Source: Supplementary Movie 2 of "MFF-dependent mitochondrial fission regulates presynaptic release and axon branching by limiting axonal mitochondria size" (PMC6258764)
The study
The authors work on mouse cortical pyramidal neurons, electroporated at embryonic day 15.5 and then cultured, and ask what the outer-membrane protein MFF (mitochondrial fission factor, a receptor for the fission protein Drp1) does for mitochondria in axons.

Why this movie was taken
It compares mitochondria along the axon shaft in live neurons at 10 days in vitro. Left panel: control shRNA. Right panel: Mff shRNA (knockdown). Mitochondria carry matrix-targeted mEos2, a photoconvertible protein. A small subset along the axon was photoconverted before time-lapse imaging. Unconverted mEos2 is shown green and converted mEos2 magenta; pale or whitish areas carry both signals. The axon itself is not labelled in the frames. The file opens with a title card. A clock in minutes is printed in each panel and reads 15.5 min at the end; the frame interval is not stated. Scale bars 2 µm.

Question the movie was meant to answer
How do individual mitochondria along the axon look and behave over time, including any joining or dividing, in control and Mff-knockdown neurons?

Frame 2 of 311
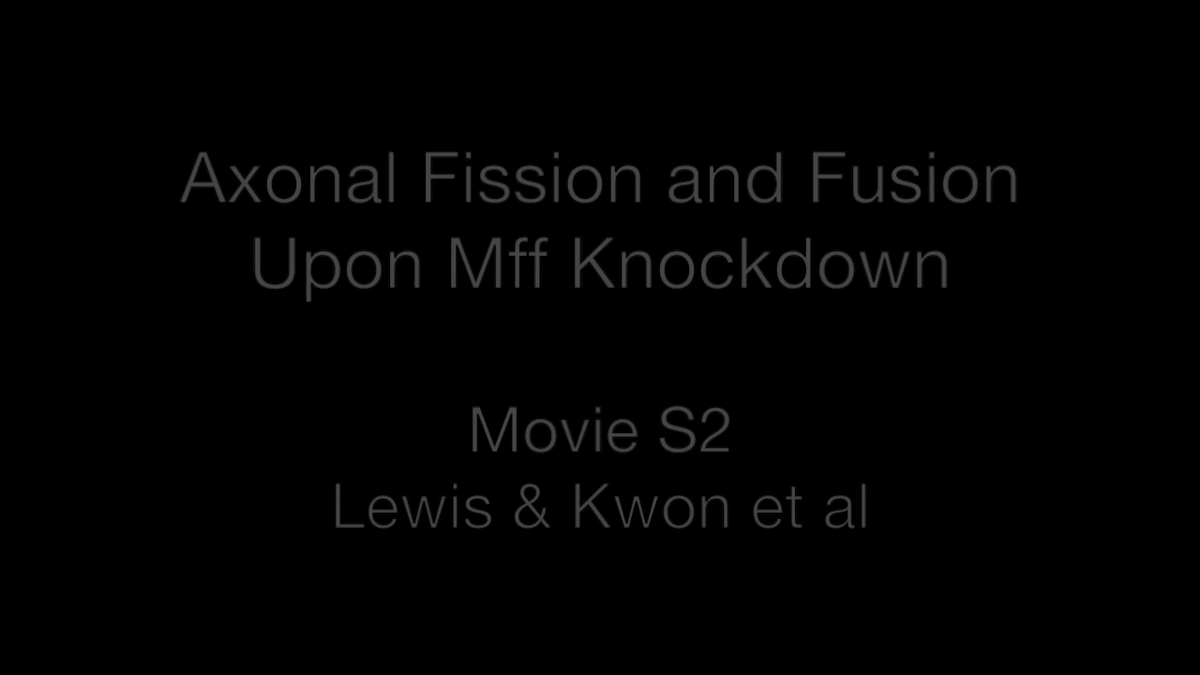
Mitochondria in the axon of a cortical pyramidal neuron lie strung along the shaft as separate organelles, where they supply ATP and take up calcium, notably near presynaptic sites. Motors carry some of them along microtubules, while many stay docked. Their size reflects a balance: mitofusins and OPA1 fuse the outer and inner membranes, and Drp1, recruited from the cytosol by outer-membrane receptors such as MFF, constricts and divides them. In other work, axonal mitochondria of these neurons are short, whereas dendritic ones are long and tubular, so fission is probably strong relative to fusion in the axon.

The experiment lowers MFF with shRNA and asks whether axonal mitochondria then elongate, and whether they still fuse and divide. Matrix mEos2, photoconverted in only a few organelles, makes this testable: true fusion should mix converted and unconverted protein through a shared matrix, while organelles that merely touch or pass should keep their own label. Fission should leave two daughters that move or change label independently.

The neurons are not yet in view; this frame holds only the fading title card, which names fission and fusion upon Mff knockdown. The starting state of either axon therefore cannot be judged yet.

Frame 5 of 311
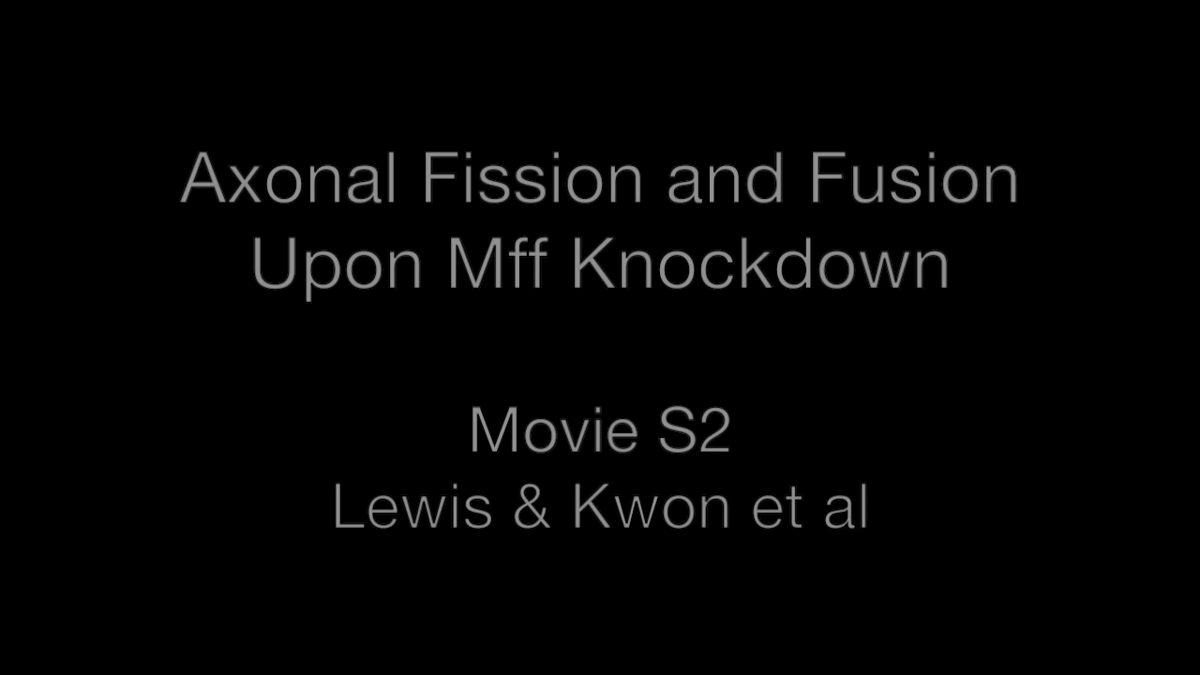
The mitochondria are still out of view, since only the title card is present and is fading in, so neither axon has shown any fusion, fission or transport yet, and none of the biological clock has run.

One point of timing will matter once the axons appear. The shRNA presumably entered these neurons at electroporation, so by 10 days in vitro MFF has probably been low for days. Mitochondrial length at the first time point should therefore report the accumulated result of altered fission, whereas the 15.5 minutes that follow sample only the events still going on. If the knockdown mitochondria are already long at the start, that would fit a past shortfall of division, but it would not by itself show that fission has stopped or that fusion has sped up.

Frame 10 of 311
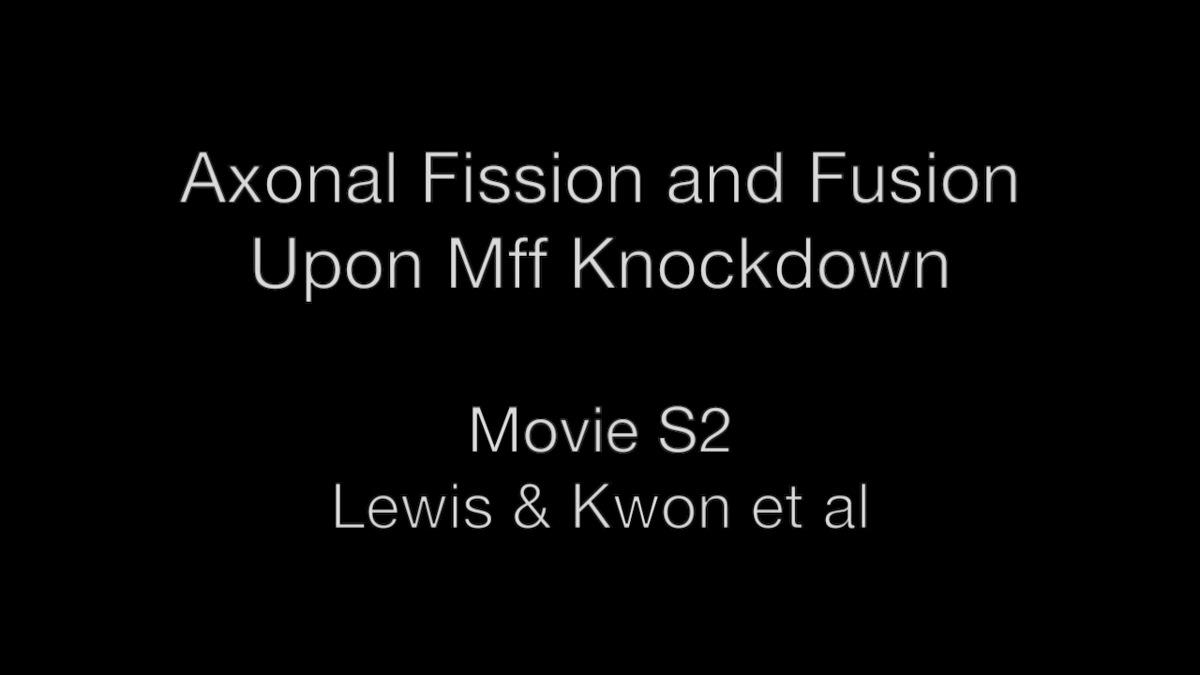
The mitochondria of both neurons remain unseen, since only the title card is present and it has simply brightened. No fusion, fission or transport has been shown, and the control and knockdown axons still cannot be compared.

One expectation to hold open is that losing MFF need not abolish division. In other cells, MiD49 and MiD51 also recruit Drp1, and shRNA usually leaves some target protein behind, so occasional fission in the knockdown axon would not be surprising. Fusion depends on mitofusins and OPA1, which the shRNA does not target, so it probably persists. If so, the two axons may differ mainly in how long a fused mitochondrion stays joined before Drp1 divides it again, which is something to follow once the organelles appear.

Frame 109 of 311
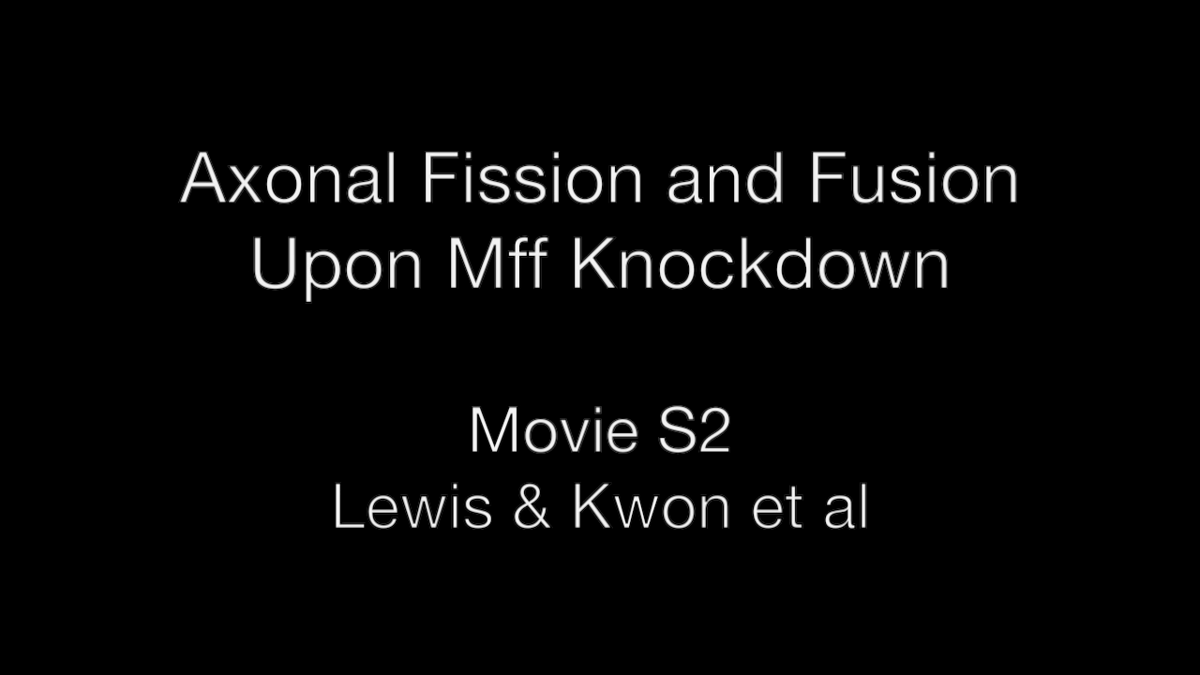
The mitochondria of both axons are still out of view, because the title card simply stays up through this interval. Neither neuron has shown any fusion, fission or transport, and control and knockdown cannot yet be compared.

One caution applies once the organelles appear. A cortical axon shaft is very thin, often narrower than about half a micrometre, so two mitochondria that pass or dock side by side would overlap within the resolution of the microscope and could look mixed without sharing a matrix. Fusion would be better supported if converted mEos2 spreads into a previously unconverted mitochondrion and remains there after the two separate. In other cells, some fusions are brief and exchange matrix protein before the partners part again, so a short contact that leaves both carrying both forms could still be a real fusion followed by fission.

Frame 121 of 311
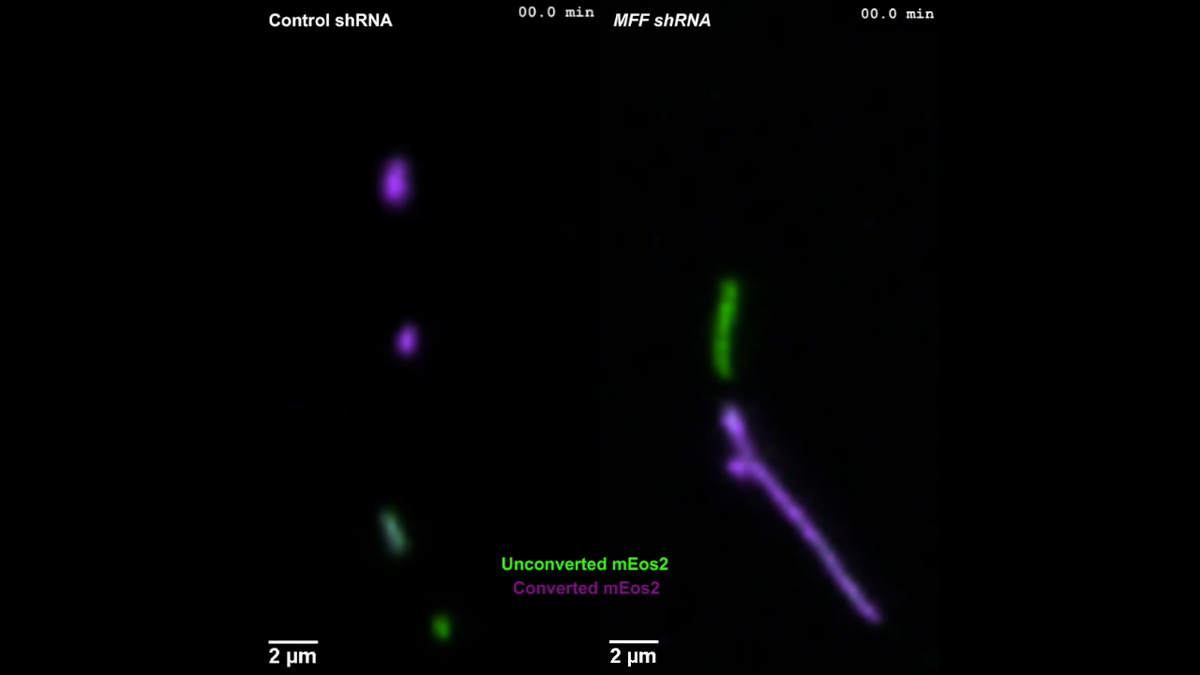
The control axon keeps its mitochondria short and well separated, whereas the MFF-depleted axon holds much longer ones, already at time zero. The four control organelles measure about 1 to 2 µm each and sit several micrometres apart. In the knockdown, an unconverted mitochondrion is about 4 µm long and a converted one about 10 µm. Because this difference precedes the recording, it fits a past shortfall of Drp1-driven division while fusion continued. That shortfall need not have been in the axon shaft: the study's description of its axon-entry movie says knockdown mitochondria are already large when they leave the cell body. Each panel here shows only one stretch of axon.

Converted mEos2 runs along the whole 10 µm tubule, consistent with one continuous matrix, but end-to-end neighbours photoconverted together would look similar. Its short side projection could be a branch or a small mitochondrion lying against it. One control mitochondrion already carries both forms, either from fusion before imaging or from partial photoconversion. The knockdown pair, about 1 µm apart with distinct labels, is well placed to reveal any fusion.

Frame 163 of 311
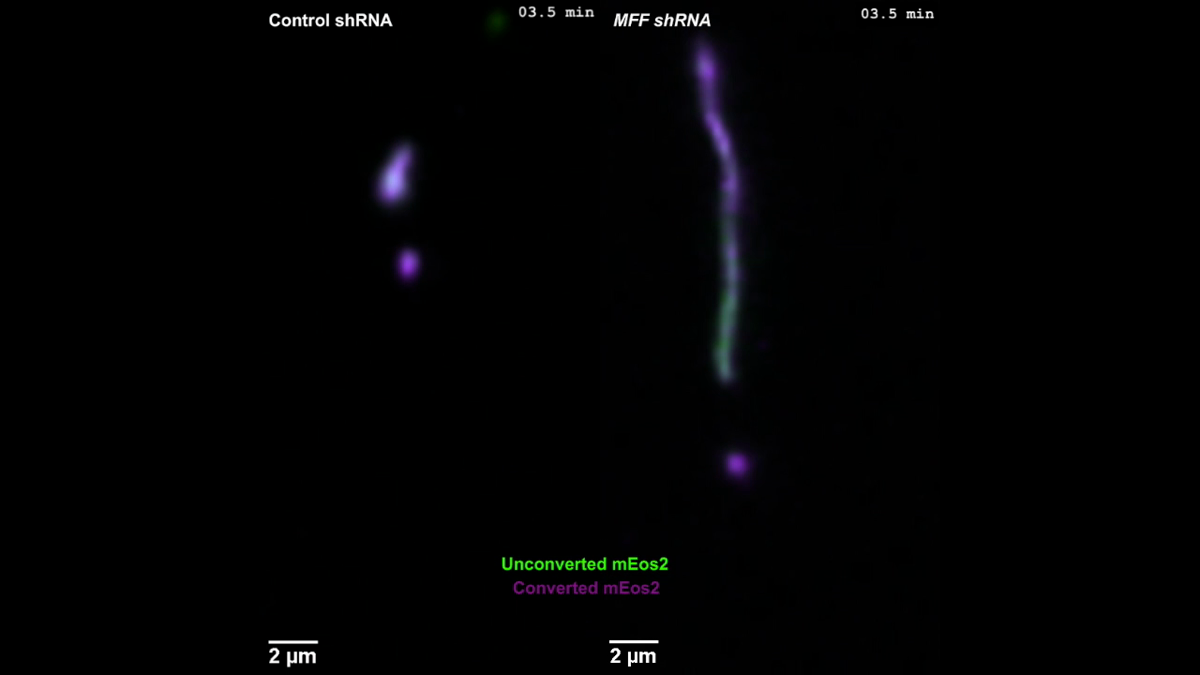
The MFF-depleted axon still fuses its mitochondria. By 1 min the two long organelles have slid about 5 µm in opposite directions and overlap with their labels still distinct, and the unconverted one ends up at the other's trailing end. Between 1.5 and 2 min they travel about 5 µm together as one unit of roughly 14 µm, the sum of their lengths, as motor transport could do. The tubule then halts while converted mEos2 gradually enters the unconverted end, where the unconverted share falls from about 0.7 to 0.5, as a shared matrix would allow; side-by-side overlap explains this less well. The earlier side projection stays behind as a converted dot, so it was probably a separate mitochondrion, although pinching off is possible.

In the control, an unconverted mitochondrion, probably the same one throughout, passes both converted ones without exchange by 1 min. The mixed one touches and passes the small converted organelle, which keeps its label, so contact alone does not cause fusion. It reaches the larger one at 2 min, yet until 3 min its protruding tip stays mainly unconverted, so at first the two probably only lie together. By 3.5 min both forms are nearly even along the pair, so their matrices probably joined between 3 and 3.5 min, although organelles this small could still be stacked.

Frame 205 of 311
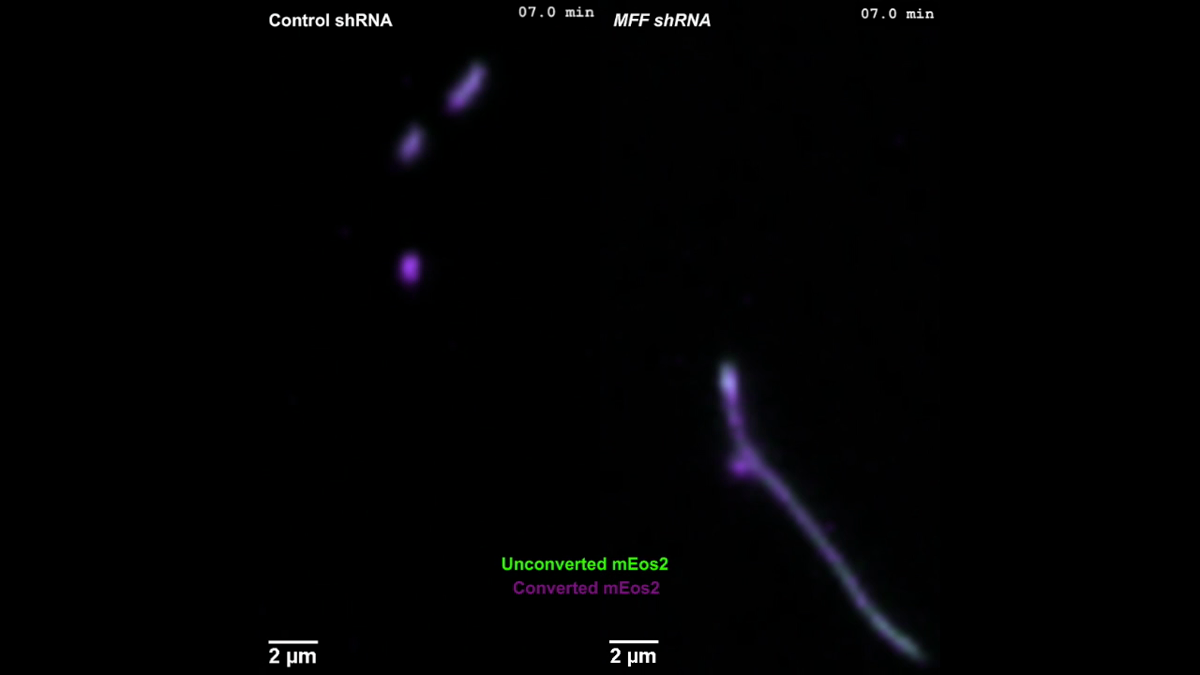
The control axon now shows fission: its joined mitochondrion lengthens to about 3 µm with both mEos2 forms spread along it, then between 6.5 and 7 min becomes two short organelles about 1 µm apart, one holding about twice the label of the other. Both carry the two forms in nearly the same ratio, although one partner was mainly converted before they met. Matrix was therefore very probably shared, which makes stacking unlikely and limits this union to about 3 to 4 min. Drp1 recruited by MFF probably made the cut, but neither is imaged. Meanwhile an unconverted mitochondrion lies on one side of the docked organelles at 3.5 min and on the other at 4 min; if it is one organelle, it passed them without exchange at about 0.7 µm/s.

The MFF-depleted axon shows no division over the same interval. Its fused tubule stays about 14 µm long while mixing proceeds, largely between 4 and 5 min: the unconverted end gains converted protein and the opposite tip turns pale. The unconverted share of the whole tubule stays near a quarter, so label is spreading within one matrix rather than arriving from another organelle. The tubule also reverses and travels roughly 13 µm in uneven steps, probably by microtubule motors, so great length does not prevent transport. It slides past the converted dot, which stays put and keeps its label, recreating the initial side projection and favouring a separate, docked mitochondrion.

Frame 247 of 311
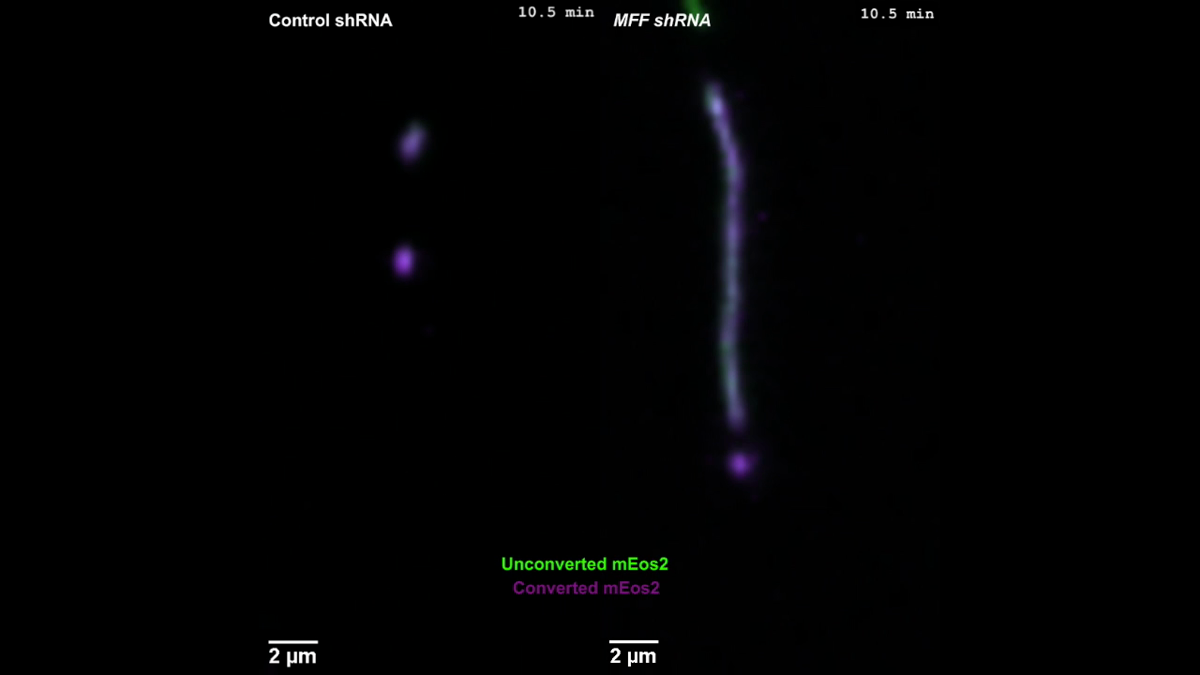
The control axon's fission was complete, since its two daughters now behave independently: the one farther along the shaft is gone by 7.5 min, most likely carried out of the field by motors, while its sister stays docked near the small converted mitochondrion. An unconverted mitochondrion appears beyond this resting pair at 8.5 min, and one is on their other side at 9 min. If it is the same organelle, it covered about 15 µm in 30 s, within the range of microtubule transport, and neither docked neighbour changed label, so passing again did not mean fusing.

The MFF-depleted axon reverses its whole tubule, still about 14 µm long and undivided, and carries it roughly 12 µm back past the docked dot by a short step, a pause, slow advance and a final faster run. Both mEos2 forms become nearly even from end to end by about 9 min, as a shared matrix predicts. The docked dot is now about 1 µm clear and still mainly converted, so it was very probably a separate mitochondrion. An unconverted mitochondrion now lies a few micrometres ahead, a possible next fusion partner.

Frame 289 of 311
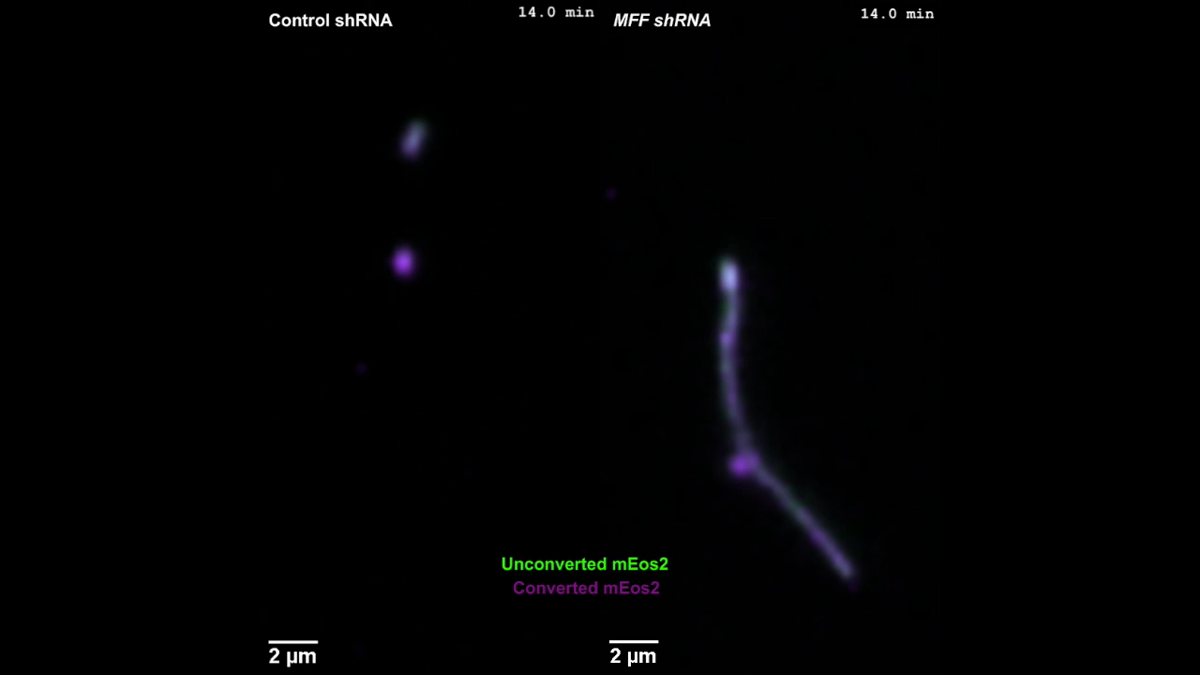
The MFF-depleted axon reverses its long mitochondrion without dividing it. After about 1.5 min of little more than creeping, the tubule runs nearly 6 µm back between 12 and 12.5 min (roughly 0.2 µm/s on average), then pauses with a slight backslide and later advances about another micrometre. Such halting motion fits motors of opposite polarity, or motors working against anchors, though neither is imaged. The organelle bends along the axon's path yet stays about 14 to 15 µm long, so bending and pulling have not broken it. It slides past the docked converted dot again, and the dot keeps its place and label.

The unconverted mitochondrion formerly ahead of it is no longer there at 11 min, with no sign of fusion. A faint unconverted one is by then beyond the dot and creeps about 2 µm toward it by 12 min. The tubule's tip meets it at 12.5 min, and it is still distinct just ahead of the tip at 13 min. By 13.5 min it has vanished while the tip has drawn back slightly: fusion, overlap or departure are all possible.

The control axon's two short mitochondria remain docked about 5 µm apart, with no exchange or division.

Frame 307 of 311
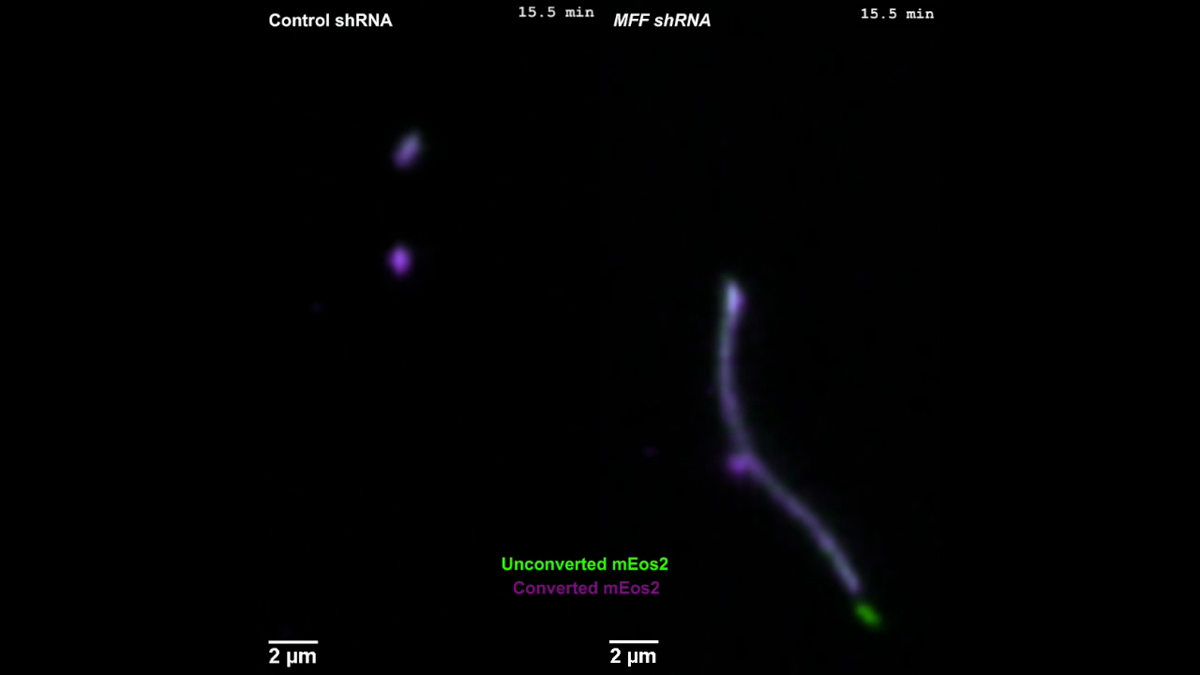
The MFF-depleted axon sends a small unconverted mitochondrion past its long one, apparently without fusion. The small organelle appears about 9 µm beyond the tubule's pale tip at 14.5 min, overlaps that tip at 15 min and, if it is the same one, lies just past the opposite tip at 15.5 min. That is roughly 14 µm in 30 s, or about 0.5 µm/s, well within motor transport. It keeps its unconverted label, and the pale tip loses the extra unconverted signal, so the overlap was probably side-by-side passage. Even with MFF low, contact does not commit mitochondria to fuse.

The tubule itself advances just over 1 µm, then slides back slightly, remaining about 14 µm long and undivided past the docked dot. The control pair stays short, docked and distinctly labelled. These axons therefore fit continued fusion with too little division when MFF is low, although one brief recording cannot show that fission is absent.

